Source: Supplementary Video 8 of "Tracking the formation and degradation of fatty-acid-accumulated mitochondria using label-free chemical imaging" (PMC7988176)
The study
The authors use label-free chemical imaging, mainly coherent anti-Stokes Raman scattering (CARS), to follow lipid-containing organelles in living MIAPaCa-2 cancer cells kept at 24 °C (hypothermia) or 37 °C.

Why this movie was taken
The file has no descriptive caption. From the file order it is probably one part of a time-lapse series of a live cell held at 24 °C and then rewarmed to 37 °C, but this is unsure, and so is the temperature during this part. The image is a single grey panel, with no dye visible or stated; grey level is probably CARS signal in the C–H stretching region (CH2, tuned near 2884 cm-1), where lipid-rich structures, including lipid droplets, are bright. There are 100 frames. The paper's usual acquisition time is 2.2 s per image, which would give about 220 s, but no clock is printed and the interval is not confirmed for this file. No scale bar is shown.

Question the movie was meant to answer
Do the lipid-rich structures in the cell change in shape, position, number or brightness during the recording?

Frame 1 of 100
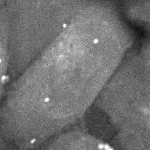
These are living MIAPaCa-2 cells, a pancreatic cancer line, packed side by side, with one elongated cell filling the centre and narrow, lipid-poor gaps separating it from its neighbours. The contrast is probably CARS from CH2 bonds, so lipid droplets stand out because their cores of triacylglycerol and sterol esters pack these bonds densely, while protein- and water-rich cytoplasm gives a weaker signal. I call the round bright bodies droplets, but nothing here marks them: the authors also describe fatty-acid-accumulated mitochondria in these cells, which such a signal could not exclude.

Droplets grow from the ER, store fatty acids and release them by lipolysis or lipophagy. In other cells they move both ways along microtubules, and starvation disperses them (PMC4446796). Cooling slows motors and enzymes and stiffens membranes; rewarming should reverse much of this. The movie tests whether such changes appear within minutes, although the temperature here is unconfirmed.

At the start, the central cell shows little neutral lipid in this optical plane: two well-separated compact droplets. Another sits right on its border with the dim cell beyond the upper flank and could belong to either; one near its lower end is also uncertain. Neighbours carry clustered droplets, so storage varies between cells. A granular, moderately bright patch in the central cell is probably membrane-rich ER, Golgi or mitochondria beside a smoother nuclear region. The cell edges look intact, without obvious blebs; droplet motion cannot yet be judged.

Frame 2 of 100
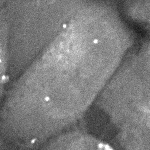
The droplets stay almost in place, each making at most a small step, as expected for lipid stores held in crowded cytoplasm rather than hauled along microtubules. The central cell's lower droplet shifts by about a fifth of its width toward the cell middle, the one at the upper flank moves slightly the opposite way, and the other interior droplet hardly moves. Drift of the whole field would carry them together, so part of this is probably local jiggling from thermal motion and active stirring by the cytoskeleton, though one interval cannot separate the two.

No droplet appears, disappears or fuses, which fits the slower pace of lipid synthesis and lipolysis. The grains in the central cell's membrane-rich patch look rearranged, perhaps as small organelles move, but noise contributes. The right-hand neighbour looks slightly brighter, which a small focus or laser change could explain, so it is not evidence of new lipid. Cell borders and gaps hold their shape.

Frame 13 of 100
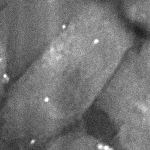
The droplets remain confined, with no sign of sustained transport along microtubules across these eleven intervals. The central cell's lower droplet, the one at its upper flank, the one near its lower end and the cluster in the cell below all shift slightly the same way, so most of that displacement is probably field drift. The other interior droplet moves against this trend, and the left neighbour's droplet pair steps and turns late in the interval, which suggests local stirring or a brief motor pull.

The central cell's lower droplet sits on the edge of a faint rounded area, probably the nucleus ringed by membrane-rich ER; ER contacts or crowding there could hold it in place. The sudden darkening of that area and narrowing of the granular patch in the latest frame coincide with field-wide banding, so they do not show lipid loss. No droplet clearly fuses, splits or vanishes.

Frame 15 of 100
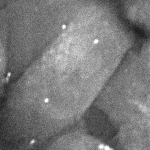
The left neighbour's droplet pair makes the only clear move: its brighter member swings about one droplet width in a single interval, mostly parallel to the central cell's flank and toward its upper end, then holds there, while the dimmer one stays close by. The pair reorients without separating, so the two are probably tethered to each other or to a shared ER strand. A short motor pull or local cytoplasmic stirring could turn them, and one step followed by a pause cannot tell these apart.

The central cell's interior droplets barely move over the same period, so this is not whole-field drift, and mobility differs between stores. No droplet clearly fuses, divides or is consumed.

The nuclear region regains its signal and the membrane-rich patch looks broad again, supporting the earlier reading that its darkening was not lipid loss. The upper-flank droplet looks fuller, but a slight focus shift could explain this, as well as the longer streak of probable membranes in the right neighbour.

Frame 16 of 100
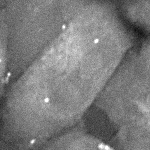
The lipid stores stay put over this single interval. The central cell's two interior droplets and the one near its lower end shift by only a small fraction of their width, no more than drift or jiggling would give. In the left neighbour, the brighter member of the pair keeps the position it reached earlier, and a thin strand now shows more clearly between it and the dimmer material. This supports the idea of a tether, perhaps an ER strand or a row of small droplets, though a slight tilt into focus would look similar.

The central cell's lower end gains diffuse signal while its droplet keeps its size. Making that much membrane or lipid in one interval is implausible, so uneven signal from the recurring banding is the likelier cause. The upper-flank droplet looks narrower again, which weakens any reading of its earlier fuller look as growth. No droplet clearly forms, fuses or is consumed.

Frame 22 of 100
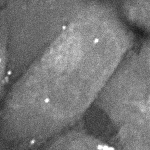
The neighbours' droplets rearrange locally while the central cell's stores stay confined. In the left neighbour, the link between the bright droplet and its dimmer companions holds for most of the interval, then looks beaded and opens into a gap as the bright droplet moves away by roughly a third to half its width. This weakens the earlier idea of a tight tether and better fits a loose row of small droplets, probably pulled apart by a motor or by local cytoplasmic flow. A thin ER link too faint to resolve could remain, and slight tilting out of focus could exaggerate the gap.

In the cell below, the cluster lengthens late in the interval from two clear lobes to about three. An existing droplet has probably swung into view or into the plane, since building one this large so quickly is unlikely.

The central cell's two interior droplets keep their positions and sizes, so these rearrangements are not whole-field drift.

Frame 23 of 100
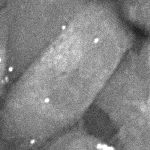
The left neighbour's bright droplet breaks further from its dimmer companions, moving about one droplet width in a single interval while they stay nearly still. It continues the separation seen just before and stays compact and bright, so the wider gap is a real displacement, not a loss of focus. This further weakens a tight tether, though a slack or unresolved ER strand could still join them. Two successive steps away from the companions make a short motor-driven run along a microtubule more plausible, but local cytoplasmic flow or a chance large jiggle remains possible until the droplet either keeps going or turns back.

The central cell's two interior droplets barely move and keep their size, so mobility again differs between stores. In the cell below, the cluster shifts slightly and its lobes blur together without clear fusion. The central cell's broader rise in diffuse signal is too fast for lipid synthesis and probably reflects the recurring banding.

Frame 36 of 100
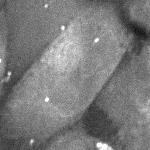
The left neighbour's bright droplet makes one more outward step and then turns back, so its move was not the start of a long microtubule run. It travels almost another full width away in the first interval, hovers for several frames, then steps back by about its own width and creeps closer, while its dimmer companions stay nearly still. By the end a curved strand seems to join them again. Successive width-long steps, a pause and a reversal would fit a short run with opposing dynein and kinesin pulls; recoil of a slack ER tether or local cytoplasmic stirring could do the same. The whole excursion lies outside the left-edge cell, in the tapering tip of the dim cell that lines the central cell's upper flank, so the pair probably belongs to that cell. Its smaller, duller look at the end is probably a tilt in focus, not lipolysis.

In that dim cell, a new compact droplet becomes visible nearer the upper end. Faint spots come first, then it sharpens, smears briefly and sharpens again, so an existing droplet has probably moved into the optical plane rather than been built there.

The central cell's two interior droplets stay confined and keep their size. In its upper corner, between nucleus and cell edge, a small lipid-poor spot becomes distinct and stays in place, probably a water-rich endosome or vacuole entering the plane.

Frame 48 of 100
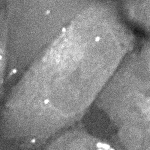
The left neighbour's bright droplet now travels with its dimmer companion in tow. The pair mostly pivots in place at first, then steps nearly a droplet width toward the central cell, pauses, and moves another width along that cell's flank toward its upper end. The companion stretches out behind the leader and then follows. That order favours a flexible link, perhaps an ER strand or adhering small droplets, so my earlier notes discounted a tether too strongly. A motor pulling the leader in bursts is plausible, though local cytoplasmic flow could also carry the pair.

The droplet that recently appeared in the cell along the upper flank goes over a droplet width deeper into that cell, but unsteadily: it first veers aside, then jumps back past its starting level. Its brightness dips and recovers on the way, as small changes of depth would produce, so it gives no sign of losing lipid.

The central cell's two interior droplets shift by about half a width or less, in different directions, and keep their size. They remain confined, with no visible net storage or lipolysis. The lipid-poor spot in its upper corner persists in the same place, so it is a real compartment rather than a passing flicker.

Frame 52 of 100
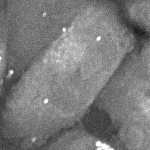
The droplet pair in the left neighbour reverses: the bright droplet draws back along the flank by about four-fifths of its width, mostly in two intervals, then pauses. The companion stays beside it and swings round slightly, so the pair keeps its link but now moves with the companion in front. A persistent tether, perhaps ER or direct adhesion, still fits. Reversal over so short a distance suggests opposing motors or shifting cytoplasm rather than committed one-way transport.

The mobile droplet beyond the upper flank wavers, then steps about a width in the last interval, away from the central cell. No gap clearly separates it from the pair, which supports placing both in one cell. The droplet near the central cell's lower end dims abruptly and stays dim while the interior droplets keep their brightness, so it has probably slipped partly out of plane; lipolysis would be slower. Those interior droplets remain confined.

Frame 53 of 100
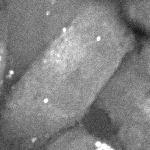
The mobile droplet beyond the upper flank steps back while almost every other store rests. It shifts about one width toward the central cell's upper end, undoing most of the step it had just taken the other way, and looks slightly dimmer and drawn out. An out-and-back move over two successive intervals argues against a sustained motor-driven run and fits opposing motor pulls, a short recoil or local cytoplasmic stirring; the frames cannot tell these apart. A faint spot becomes visible beyond it at the edge of the view, probably another droplet or membrane cluster entering the plane.

The left neighbour's pair holds position, with the dimmer companion still beside the bright droplet, so its pullback has paused. The central cell's interior droplets stay confined, and the droplet near its lower end remains dim, consistent with a lasting focus offset. In the membrane-rich patch, a few bright grains persist in place and are therefore probably real small organelles or tiny droplets. The surrounding texture brightens toward the flank, but one interval cannot distinguish membrane rearrangement from uneven signal.

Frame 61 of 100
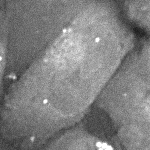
The left neighbour's droplet pair stays linked and turns as a unit: its members hold their relation through small shifts, then swing side by side late in the interval, with the brighter one about a width closer to the flank in the direction of the central cell's lower end. It dims as it swings and a little more afterwards, so it has probably tilted out of plane rather than lost lipid.

The droplet beyond the upper flank jumps more than a width deeper into its cell, hovers, then fades almost entirely within about four frames, too fast for lipolysis and probably a drop out of the plane. In the right neighbour, a small droplet appears, creeps roughly one and a half widths toward the central cell and stops. That resembles a brief microtubule run, though flow could do it. A second spot sharpens beside the upper-flank droplet, more likely entering the plane than budding.

The central cell's interior droplets remain confined. A thin curved line beside the lower one supports its position at the edge of a nucleus, probably along perinuclear ER. The grain on the patch's flank edge fades a little but keeps its place, so it is probably a small droplet or organelle anchored near the cell cortex, while grains deeper in the patch are harder to follow.

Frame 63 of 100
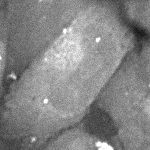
The central cell's membrane-rich patch brings small organelles in and out of view while its larger lipid stores stay confined. One grain that was faint in the patch sharpens into a bright point, then broadens and dims in nearly the same place. The grain at the patch's flank edge holds position and becomes sharper. These are probably tiny droplets or membrane clusters bobbing through the thin optical plane, since making or consuming that lipid within one or two intervals is unlikely.

The interior droplets shift by only about a tenth of their width, little more than drift and jitter. The upper one looks more elongated at the end, but that is too brief to show fusion or budding. Beside the lower one, away from the nucleus, a small rounded lipid-poor spot becomes distinct, probably a water-rich endosome or vacuole like the one persisting in the upper corner.

The right neighbour's small droplet makes no further advance toward the central cell and dims, so its suggested microtubule run has not resumed. The left neighbour's pair stays linked. The thin curved line beside the lower droplet blurs, so it adds little further support for a nuclear edge.

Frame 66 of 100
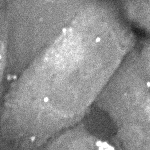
The left neighbour's droplet pair opens out while staying linked: what looked like one lumpy cluster becomes two compact bodies roughly a width apart, with a faint bridge between them. The brighter member hardly moves as its companion shifts outward, so the pair never fused and is still two separate stores. The bridge supports a flexible link, perhaps ER, although blur between two bright bodies could mimic one.

In the right neighbour, a droplet at the edge of the view moves inward by less than its width. More of it is now visible, though it is still cut off, so its apparent growth is mostly entry into the field rather than new lipid.

The central cell's lower interior droplet creeps about half a width toward the cell's upper end while the upper one stays put and is compact again, so its elongation was not lasting fusion or budding. The curved line beside the lower droplet sharpens again, restoring some support for a nuclear edge. In the upper corner, the lipid-poor compartment that has been in the same place for some forty frames is now partly edged by a brighter curved rim. It is probably a water-filled vesicle or a membrane fold at the cell edge; its persistence rules out noise.

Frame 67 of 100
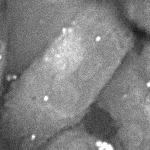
The central cell's fluid-filled compartments hold their place while its lipid stores shift. The small, rounded lipid-poor spot beside the lower droplet stays where it has been for about ten frames, so it is probably a water-rich endosome or vacuole and not noise. A fainter spot farther toward the patch and a ring within the patch are too weak to read. The compartment at the upper corner is still there but loses contrast, so it may be changing shape or leaving the plane.

The two interior droplets and the one near the lower end all shift toward the cell's upper end, by about a third of a width, slightly more for the lower-end droplet. The upper-flank droplets and the left neighbour's pair hardly move, so field drift does not explain this. The neighbouring lipid-poor spot does not follow either, which points to local stirring or pulls on the droplets more than to flow of the whole cytoplasm.

The pair dims and its bridge fades without further separation. The bridge was therefore probably at least partly blur, which weakens it as evidence for an ER tether.

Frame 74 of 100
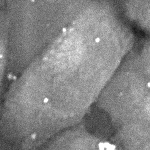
The central cell's lower stores jerk and recoil. The lower interior droplet goes a little farther toward the cell's upper end, then springs back by almost a full width within two intervals and settles; the droplet near the lower end jumps over half a width the same way first and only partly returns. Field drift is far too small to explain this. A brief motor pull, or a stretched ER or cytoskeletal link letting go, would fit, and local stirring remains possible. Both stay compact, and the upper interior droplet moves half a width or less.

The lipid-poor spot beside the lower droplet fades over about five frames, probably leaving the plane. The compartment at the upper corner stretches into a narrow slit alongside the nuclear edge, which favours a flattening vacuole or membrane fold.

In the left neighbour, the dimmer droplet draws toward its partner until their edges nearly touch, and the pair tilts. They remain two bodies, so this looks like flexible association, although close approach alone cannot prove a tether.

In the right neighbour, the small droplet steps about one width closer to the central cell midway through, then holds. A second advance in the same direction modestly revives a burst-and-pause microtubule run, but local flow still fits. Small grains line the patch's flank edge, probably organelles near the cell cortex, while the second upper-flank droplet dims and spreads, as defocus would make it.

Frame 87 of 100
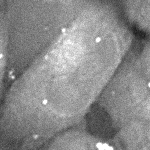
The left neighbour's two droplets swivel as a unit, which makes a physical link likelier than chance closeness. From lying nearly side by side they swing through a large angle early on, stretch slightly with a faint bridge between them, hold, and swing partway back at the end. A flexible contact, perhaps shared ER, fits; stirring or brief motor pulls could turn them.

In the right neighbour, the small droplet pauses, then steps more than its width closer to the central cell and stops. A third advance in the same direction strengthens the burst-and-pause microtubule reading. The droplet at the edge of the view slips partly back out of it.

Curved lines now persist beside the lower interior droplet and along the far flank at the upper end, probably nuclear envelope with its ER. They suggest one long nucleus opposite the membrane-rich patch, holding two rounded, slightly brighter bodies that could be nucleoli. Both interior droplets lie on its rim; the lower one shifts about half its width and the upper less.

At its upper corner the central cell begins to draw back from the right neighbour, and the lipid-poor gap between them widens. A small loss of adhesion or weak cortical contraction could do this, though a change of focus plane could contribute. The second upper-flank droplet fades, probably out of plane. Neither interior droplet shows clear growth or lipolysis.

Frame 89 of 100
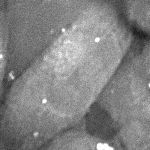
The droplets keep making short local moves, with no visible synthesis, lipolysis or fusion. Beyond the upper flank, a faint spot shifts about a droplet width toward the central cell in one interval, then turns slightly along the flank. It is probably a small or partly out-of-plane droplet, perhaps the mobile one that faded earlier. A brief motor pull or local flow could move it, and two intervals cannot separate them.

The droplet near the central cell's lower end creeps over half its width toward the cell middle in two successive steps. The interior droplets shift less, so drift alone does not explain it. In the left neighbour, the pair closes into a short, two-lobed rod, consistent with a flexible link rather than merger.

The membrane-rich patch reshuffles its grains, probably as small organelles cross the plane, and the grain on its flank edge looks softer but keeps its place, as it has for dozens of frames. A body that stays put beside the plasma membrane while its surroundings reshuffle is probably anchored there, although nothing here identifies it. The right neighbour's small droplet makes no further clear run. The nuclear arcs remain, but fainter.

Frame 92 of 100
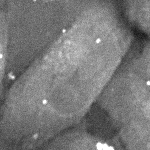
The right neighbour's stores now shift together, which points to movement of the surrounding cytoplasm more than separate motor runs. Its edge droplet moves inward and toward the upper end by over half a width, mostly in the first two intervals, then slows. The small droplet slips the same way by less than its width, while the central cell's interior droplets shift slightly the opposite way, so drift cannot explain it. This somewhat weakens the burst-and-pause microtubule reading.

The droplet near the central cell's lower end falls back, partly with drift, and dims, so its inward creep was not sustained. In the left neighbour, the pair stays joined and its brighter member swings slightly toward the central cell, still without merging.

The patch fades abruptly in the last interval along with the cytoplasm beyond the flank, probably uneven signal again; the same grains persist in it. The arc from the lower droplet now curves to the far flank, further supporting a nuclear edge there.

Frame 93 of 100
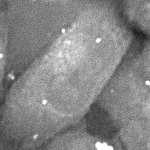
The central cell's lipid stores stay confined over this single interval: its two interior droplets move by no more than a small fraction of their width and keep their size. The membrane-rich patch regains its signal at once, with the same main grains in place, which supports uneven signal rather than membrane loss as the cause of its fading. The droplet near the lower end also brightens where it sits, so its dimming was probably a focus offset, not lipolysis.

In the right neighbour, the edge droplet edges farther inward, while the small droplet slips slightly back toward the lower end. Both moves are close to jitter, but they no longer match, so the shared cytoplasmic flow I suggested gains no support here. The left neighbour's pair stays joined and hardly moves, though a faint arm beside the dimmer member fades, probably as a small droplet or membrane strand leaves focus. The nuclear arc persists beside the lower droplet but is less clear toward the far flank.

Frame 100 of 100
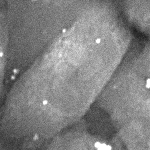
The neighbours' droplets keep rearranging to the end while the central cell's stores stay confined. In the left neighbour, the pair first swivels until its members lie one beyond the other along the flank, then opens by about half a width in the last interval. No bridge is clear across the gap, so any link must be slack or too thin to resolve.

In the right neighbour, a second lobe comes in beside the edge droplet and the body turns, so it is probably a cluster still entering the view. The small droplet creeps about a width back from the central cell and toward its upper end, then slows; this weakens the one-way microtubule run and suggests local stirring or opposing motors.

The gap between the central cell's upper corner and the right neighbour is now wider and the corner's outline straighter, so the cell edge has drawn back there by about a droplet width since mid-recording. The interior droplets barely move and keep their size. Over the recording, droplets changed position, grouping and focus, but no visible change requires lipid synthesis, lipolysis or fusion. With temperature unconfirmed, this motion cannot be assigned to cooling or rewarming.

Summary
MIAPaCa-2 cells store neutral lipid in droplets held within crowded cytoplasm, where ER contacts, stirring and microtubule motors can confine or move them. The bright bodies are read as droplets from their compact shape; without a marker, fatty-acid-loaded mitochondria, which the authors describe in these cells, are not excluded. The central cell's two interior droplets stayed compact, ending less than a width from where they began (frames 1–100, about 0–218 s if 2.2 s per frame applies); the lower one jerked toward the cell's upper end and sprang back (frames 64–70). The upper-flank droplet crept about a width along the border, mostly by frame 53 (about 114 s).

Neighbours' stores moved more. The left neighbour's bright droplet, probably in the tapering tip of the cell along the upper flank, left its companions in width-long steps (frames 22–24, about 46–51 s), returned by frame 36 (77 s), and moved with a companion by frame 48 (103 s). This pair swivelled repeatedly and had opened again by frame 100. The right neighbour's small droplet advanced in steps (frames 57–84, about 123–183 s), then retreated. Reversals favour local stirring or opposing motor pulls over committed transport. Many grains in the membrane-rich patch came and went, but one on its flank edge kept its place from about frame 41. A lipid-poor compartment stood in the central cell's upper corner (about frames 26–66), then flattened, and that corner later drew back from the right neighbour. No event required lipid synthesis, lipolysis or fusion.

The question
Partly answered. Position changes clearly: the left neighbour's droplets differ in place and arrangement in frames 1, 24, 53, 74 and 100, while the central cell's interior droplets stay near their starting places. Shape changes mainly by regrouping of clusters; single droplets stay compact. Apparent number changes, as spots beyond the upper flank (frame 32) and in the right neighbour (frame 57) appear, but entry into the plane or field explains these better than formation. The droplet near the central cell's lower end dims abruptly at frame 49 and stays mostly dim, with a brief recovery near frame 67, probably through defocus. Brightness is unreliable because of banding, focus shifts and apparent saturation of bright droplets. With temperature unconfirmed, no thermal effect can be inferred. The file supplied as Video 9 contains the same frames, so it offers no later or rewarmed state to compare.

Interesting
First, both of the central cell's interior droplets lie on the rim of its long nucleus, which shows faintly throughout as a smoother area with a brighter edge, while the left neighbour's droplets roam. Perinuclear ER may anchor them, and the lower one's recoil near frame 70 would suit an elastic link. The confinement is clear, the anchor a guess. Tracking droplets with ER and nuclear labels, before and after microtubule depolymerisation, would test it.

Second, the left neighbour's pair travels and swivels together without merging (frames 43–99), yet opens without a visible bridge by frame 100. A flexible ER link or weak adhesion is possible; I am moderately confident in the association, not in its cause. Fast three-dimensional CARS with an ER marker would show whether a strand joins them.

Third, the cell below shows a dense droplet cluster whose visible bright area roughly triples by about frame 70 and then levels off, while the central cell shows few droplets. This could reflect different lipid uptake or metabolic state. The contrast is clear in this plane, but one slice may mislead, and the cluster is cut by the edge of the view, so its growth is more likely movement into view. Whole-cell volumes and labelled fatty-acid uptake would test it.

